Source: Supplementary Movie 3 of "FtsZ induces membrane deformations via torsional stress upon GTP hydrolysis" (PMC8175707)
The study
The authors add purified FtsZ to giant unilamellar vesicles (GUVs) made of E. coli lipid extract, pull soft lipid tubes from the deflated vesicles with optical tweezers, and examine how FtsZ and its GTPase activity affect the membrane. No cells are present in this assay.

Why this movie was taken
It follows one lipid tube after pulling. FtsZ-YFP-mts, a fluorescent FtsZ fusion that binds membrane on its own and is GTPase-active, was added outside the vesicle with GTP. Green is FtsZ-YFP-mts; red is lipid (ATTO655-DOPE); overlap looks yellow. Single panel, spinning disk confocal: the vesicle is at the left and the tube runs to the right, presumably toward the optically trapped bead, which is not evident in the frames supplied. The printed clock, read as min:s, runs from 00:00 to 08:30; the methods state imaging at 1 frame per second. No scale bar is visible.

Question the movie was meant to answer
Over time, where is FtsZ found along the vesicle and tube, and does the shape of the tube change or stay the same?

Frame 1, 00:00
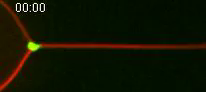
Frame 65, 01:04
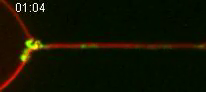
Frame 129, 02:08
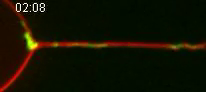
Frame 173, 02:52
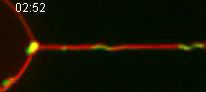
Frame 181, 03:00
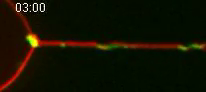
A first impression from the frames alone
The neck assembly gains lipid signal and may be a collapsed tube coil. At 00:00 the neck patch is dominated by FtsZ-YFP-mts. Between about 00:58 and 01:42 it opens into lobes and a hook or loop at the tube base, with lipid following part of that shape. By 02:25 it is compact with strong overlap of FtsZ and lipid, and it stays so. FtsZ may have gathered folded or coiled membrane there before the distal coil formed, so the neck body could be an earlier or more extreme version of the same compaction. This is inference: the structure is near the resolution limit, and stacked vesicle membrane, brightness saturation or focus could also raise the overlap.

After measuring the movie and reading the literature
Membrane gathers at an FtsZ-coated tube neck
In one filmed membrane tube, the clump of bacterial division protein FtsZ where the tube meets its vesicle gains lipid, passes through a hooked shape and packs into a bright knot, but the movie cannot show where that lipid came from or whether the knot is wound-up tube or folded vesicle wall.

What cannot be tested comes first: there is one neck on one tube, no z-stack, red that clips once the knot is bright, and no other movie showing a full neck. The origin of the lipid and the inner shape of the knot are therefore open.

What is seen is this. FtsZ bound to slack membrane sits where a pulled tube leaves its vesicle. Lipid signal there rises from 23.5k to 31.1k and later 35.8k, while the neighbouring vesicle wall is steady. FtsZ colour spilling into the lipid channel is unlikely, because equally bright clusters in Movie 2 show almost no red. The largest sudden rise falls at frame 20, together with FtsZ, and briefly reverses at frame 27, so movement into focus may contribute. The later rise begins around frame 113 and may be gradual. The turn from green to yellow is mainly compaction, FtsZ loss and clipping: bright lipid area grows from 19 to 67 pixels as FtsZ falls.

The hook is real in this one case. Lipid alone traces a bent tube base from about frame 70 to 108, also at coarse colour resolution. It straightens as an FtsZ spot leaves its outer end and moves along the tube.

What remains inferred is the cause. A collapsed tube coil is not shown: the hook is seen to straighten, not wind in. My preferred reading, at about 0.45, is that folded vesicle-side membrane, like the inward cones of Fig. 1b, condenses at the junction. A vesicle-side lobe is present at both rises, but such lobes also appear at other times without a rise, and of two FtsZ patches that can be followed along the wall into the neck, neither left a lasting lipid gain. The tube itself brightens by about 30%, and after frame 40 the neck-to-tube ratio barely changes, so falling tension may explain much of the unclipped later gain. The box sum falls late while the fit to unclipped pixels rises, so even the final trend is uncertain.

Fig. 2b already prints the beginning and end: neck green at 0 s, white from 175 s. The passages read do not discuss it. Cones, stored membrane and supercoiled tubes are known for FtsZ. What is left is a hook stage and a timing in one tube, a small addition to known behaviour. Unclipped z-stacks of several necks, with the low-GTPase mutant alongside, would decide.

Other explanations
1. Collapsed or supercoiled tube base (the reader's idea), about 0.2. FOR: a true lipid hook at the tube base about 12 px long by eye; FtsZ-coated supercoiled tube is documented (Fig. 2d, S1e). AGAINST: in the 1 hook seen, the hook straightens at frames 107-113 while an FtsZ spot leaves its outer end and moves down the tube; no turns are seen feeding in. Bead retraction, the direct test, cannot be run.
2. Out-of-focus material rotating into the plane, about 0.2. FOR: both colours jump within one frame at frame 20 and dip and return at 25-28; lobes appear and vanish. AGAINST: later, lipid rises without FtsZ, and the knot persists over 6 minutes.
3. Wider tube and funnel as tension falls, about 0.1 as the main cause. FOR: tube lipid up about 30%, thicker base, and neck/tube ratio nearly flat after frame 40. AGAINST: the compact non-axial knot and the frame 20 jump.
4. Clipping or bleed-through alone, about 0.05. AGAINST: low red spill in Movie 2 and a first rise before significant red clipping. Clipping does exaggerate the yellow.

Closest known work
PMC8175707 (the source, opened in passages and figures) is nearest: Fig. 2b already shows this neck turning white, plus inward cones and supercoiled tubes. Left as new: the hook stage, the timing and the lipid measurement, in 1 neck.
PMC7756778 (opened in passages), nearest other paper: FtsZ inside vesicles forms FtsZ-filled cone-like protrusions at low tension, where membrane area is stored. Same: membrane-bound FtsZ holds spare membrane. Differs: inside not outside, no pulled tube, no neck knot.
PMC7260177 (abstract opening only): ESCRT-III proteins recruited to the neck of pulled membrane structures and inducing helical tubes. Differs: another protein; not checked for neck lipid gain.
PMC11214096 (abstract opening only): nanotubes become double-membrane sheets at liquid interfaces, without FtsZ.
PMC5979038 (abstract opening only): FtsZ rings on flat membranes; no tube.

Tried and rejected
A first neck box (rows 42-68) cut the top of the assembly; replaced in a check. The kymograph rows 40-72 of a check were also not drift-corrected, so its tube values may lose a little signal in some frames; mid-tube values were repeated with drift correction in a check. Duplicate frames: none (minimum frame difference 1.57). Bleed-through: rejected as sole cause. Bleaching or gain change: rejected, wall steady. Video colour smearing as cause of the hook: rejected by block averaging. Delivery by arriving patches: 0 of 2. Two discrete steps: kept only for frame 20; the later rise may be gradual. Clock digits form the bright columns at the left of the wall kymograph and were ignored. Not run: step-versus-ramp comparison, knot angle tracking, any mutant neck in full view.

